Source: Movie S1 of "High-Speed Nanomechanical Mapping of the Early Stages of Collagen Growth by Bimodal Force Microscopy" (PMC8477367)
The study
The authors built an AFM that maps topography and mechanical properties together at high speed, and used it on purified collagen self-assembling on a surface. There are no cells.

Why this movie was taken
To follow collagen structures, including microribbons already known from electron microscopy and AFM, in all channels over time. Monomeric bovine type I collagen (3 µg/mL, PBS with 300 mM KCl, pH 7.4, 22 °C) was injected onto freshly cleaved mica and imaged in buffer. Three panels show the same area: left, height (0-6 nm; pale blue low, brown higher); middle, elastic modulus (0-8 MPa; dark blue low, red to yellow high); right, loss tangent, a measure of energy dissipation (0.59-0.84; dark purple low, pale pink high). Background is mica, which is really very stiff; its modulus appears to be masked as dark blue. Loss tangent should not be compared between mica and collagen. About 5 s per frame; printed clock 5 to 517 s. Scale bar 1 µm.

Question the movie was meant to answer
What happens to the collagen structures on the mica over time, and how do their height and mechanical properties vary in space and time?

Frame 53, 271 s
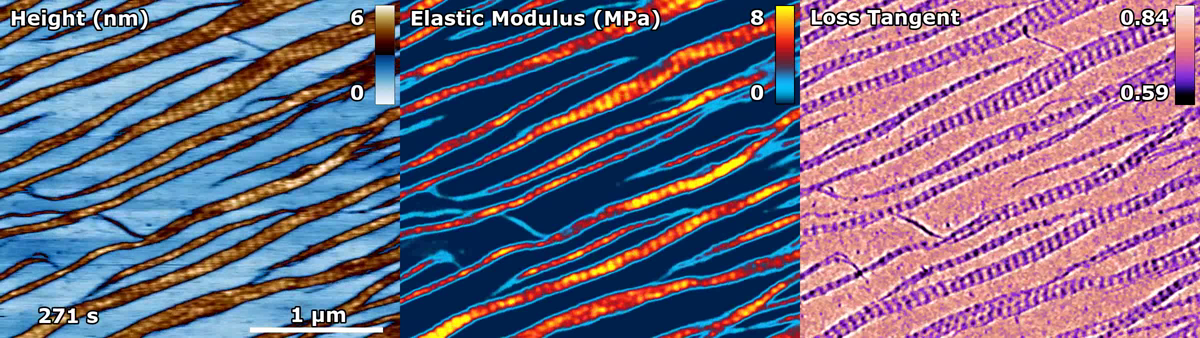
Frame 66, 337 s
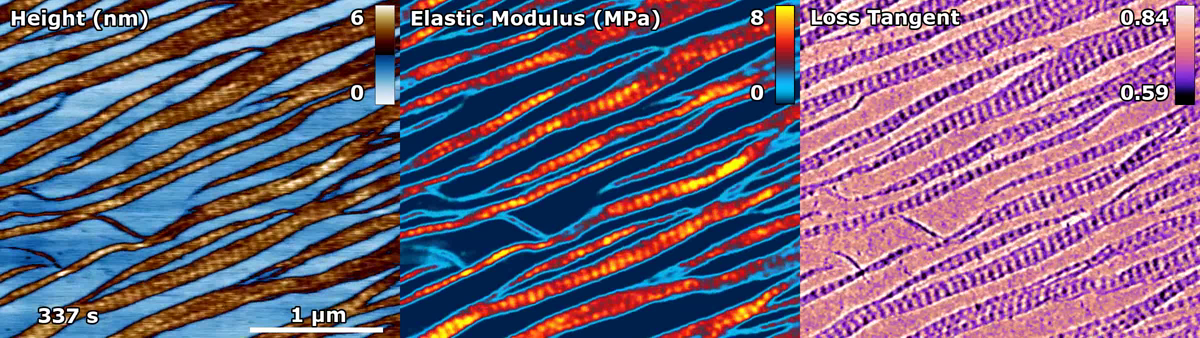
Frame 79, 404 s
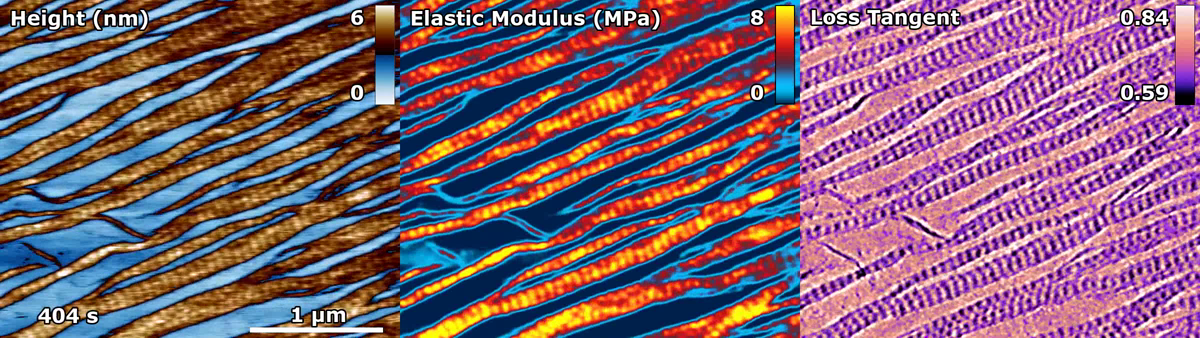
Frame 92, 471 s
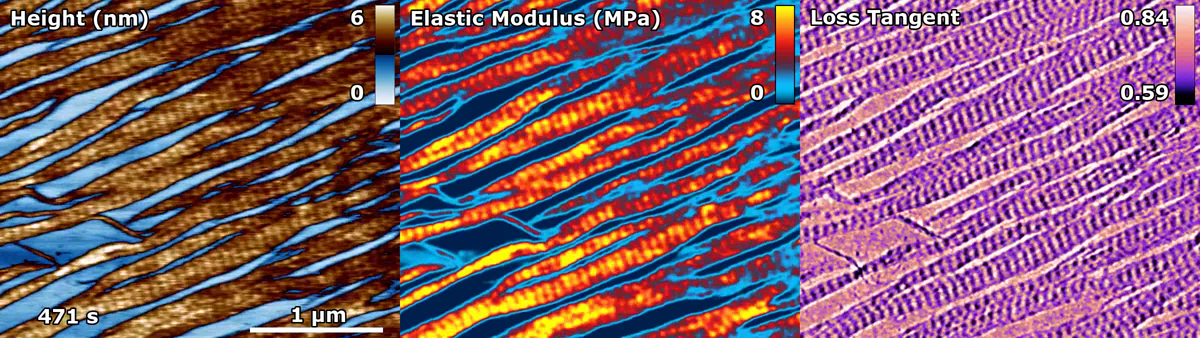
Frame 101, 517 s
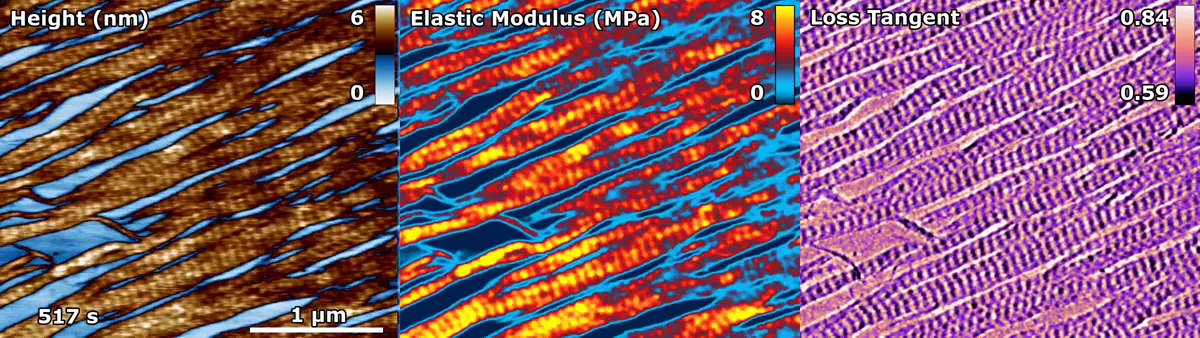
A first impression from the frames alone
A narrow ribbon grows taller and very stiff instead of widening. Seen: early in the movie this segment is thin and only moderately stiff. From about 270 s, and clearly by 337-368 s, it is among the brightest features in height and near the top of the modulus scale almost continuously, with weaker beading than its neighbours. It stays much narrower than the ribbons that broaden around it, although open mica lies beside it. Most of the sheet does the opposite, widening at nearly constant height. Inference: where sideways binding to the mica is blocked, molecules may stack upward or pack into a rounder, fibril-like bundle, so one chemistry would give both flat microribbons and a more fibril-like form depending on local surface contact. The notes describe the cross-strand but not this change in growth mode.

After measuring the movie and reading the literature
The stiff narrow ribbon still widens like others
One collagen ribbon that seemed to grow upward instead of sideways in fact starts late and then more than doubles in width, with an ordinary gain in height; why it reads as so stiff is not settled.

Collagen on mica usually forms flat ribbons that widen at nearly constant thickness. The first reader saw one segment, below the left-hand bare pocket, that seemed to become taller and stiffer instead of wider. Two decisive tests cannot be run: the raw, unclipped height is not available, and the paper does not say how images were levelled. From 368 s about half of the crest is clipped at 6 nm, so a modest late excess stays possible.

The appearance is real. Displayed height and modulus are extreme for the width, and the segment has the highest core modulus of the 11 ribbon sections that began equally thin. It is also narrower than most.

The growth claim fails. All 11 of 11 sections widen by 404 s, this one included. It stays near 42 nm until about 204 s, then reaches 95 nm at 404 s and 129 nm near the end; half-height width also doubles. Four of the 10 other sections were also still narrow at 204 s. Measured from the mica beside it, height rises from about 3.1 to 3.6 nm at 337 s, when little is clipped, and 3.8 nm at 404 s; 5 and 4 of 10 other sections gain more. This resembles the microfibril-to-microribbon step the authors report (Fig. 3). Against this reading, ribbons of the same current width are mostly lower: the segment lies at about the 76th to 91st percentile.

Part of the displayed height is floor. Mica in the pocket region reaches 2.06 nm, against 1.45 nm elsewhere. In the lower half of the field, a straight row fit that includes collagen predicts mica level at 9 of 9 time points (r 0.65-0.73), and misaligned rows do not match it (at most 0.44). Fitting lines through raised features is a known AFM error (PMC5905267). But the amplitude is only about half that predicted and the upper rows follow poorly, so levelling is an inference, and a thin film in the pocket may contribute.

The stiffness is less settled. The paper corrects modulus for thickness, so a raised floor could inflate it, and pooled sections agree. Counting each ribbon once does not: modulus follows floor only weakly (r about 0.2, n = 10), and other saturated patches lie on ordinary floor.

What is seen is one late-starting ribbon that widens with an ordinary height gain. Blocked binding, upward stacking and a fibril-like form are untested, and nothing measured requires them.

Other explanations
A. Real upward stacking into a rounder fibril where mica blocks side binding (about 8%). For: highest modulus of 11 sections; equal-width height percentiles 76-91; clipped late crest; pocket edge moves 15 nm against 34 on the other side by 404 s; growth from 271 to 404 s is at the 22nd percentile. Against: width more than doubles; height gain exceeded by 4-5 of 10 others; edge asymmetry 0.40 is inside the spread of others (median 0.20, 75th percentile 0.42); by frame 99 the pocket edge has moved 30 nm or more at most positions. Blocked binding itself was never tested.
B. Thin loosely bound collagen film in the pocket raising the floor for real (about 10%; may coexist). For: faint modulus haze in the pocket (also Fig. 1); lower pocket loss tangent, 0.731 against 0.751 at frame 73, although loss tangent on mica is not a sound measure. Against: floor gradient runs smoothly across ribbons to x about 200 and follows row coverage. It would not show upward ribbon growth.
C. Strands lying over the ribbon near x 60 as the whole cause (about 2%). For: a bright spot where a strand meets it. Against: the bright zone also covers x 80-130.

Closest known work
PMC8477367 (opened; source): same movie; reports the ordinary rise of height and modulus from microfibril to microribbon. It does not discuss this segment, its late start or the shifting mica floor.
PMC5905267 (opened, passages): polynomial line fits that include raised features cause stripe artefacts in AFM; different samples; no link to modulus in the passages read.
PMC3512124 and PMC2887488 (abstracts only): background bias in high-speed AFM; tip growth of collagen fibril seeds.
Left as new: only the late start of this ribbon and an unexplained modulus excess, both from one ribbon. No open paper found on a switch from lateral to vertical collagen growth on mica, but much older collagen-on-mica work did not appear in my searches.

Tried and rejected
Drift and repeated frames: excluded. Same area, merely taller: rejected. Pocket-edge pinning as special: inside the range of others. Floor height as the general cause of high modulus: not upheld when ribbons are counted once. Zero-, second- and third-order row fits generally predict mica level less well than the linear fit. Correction to my first version: I cited a larger saturated-modulus patch at the top of the field; its position overlaps the printed panel title, so I withdraw it. The target holds the largest patch away from the title at frame 79. Sections along one ribbon are not independent, so percentiles are descriptive.

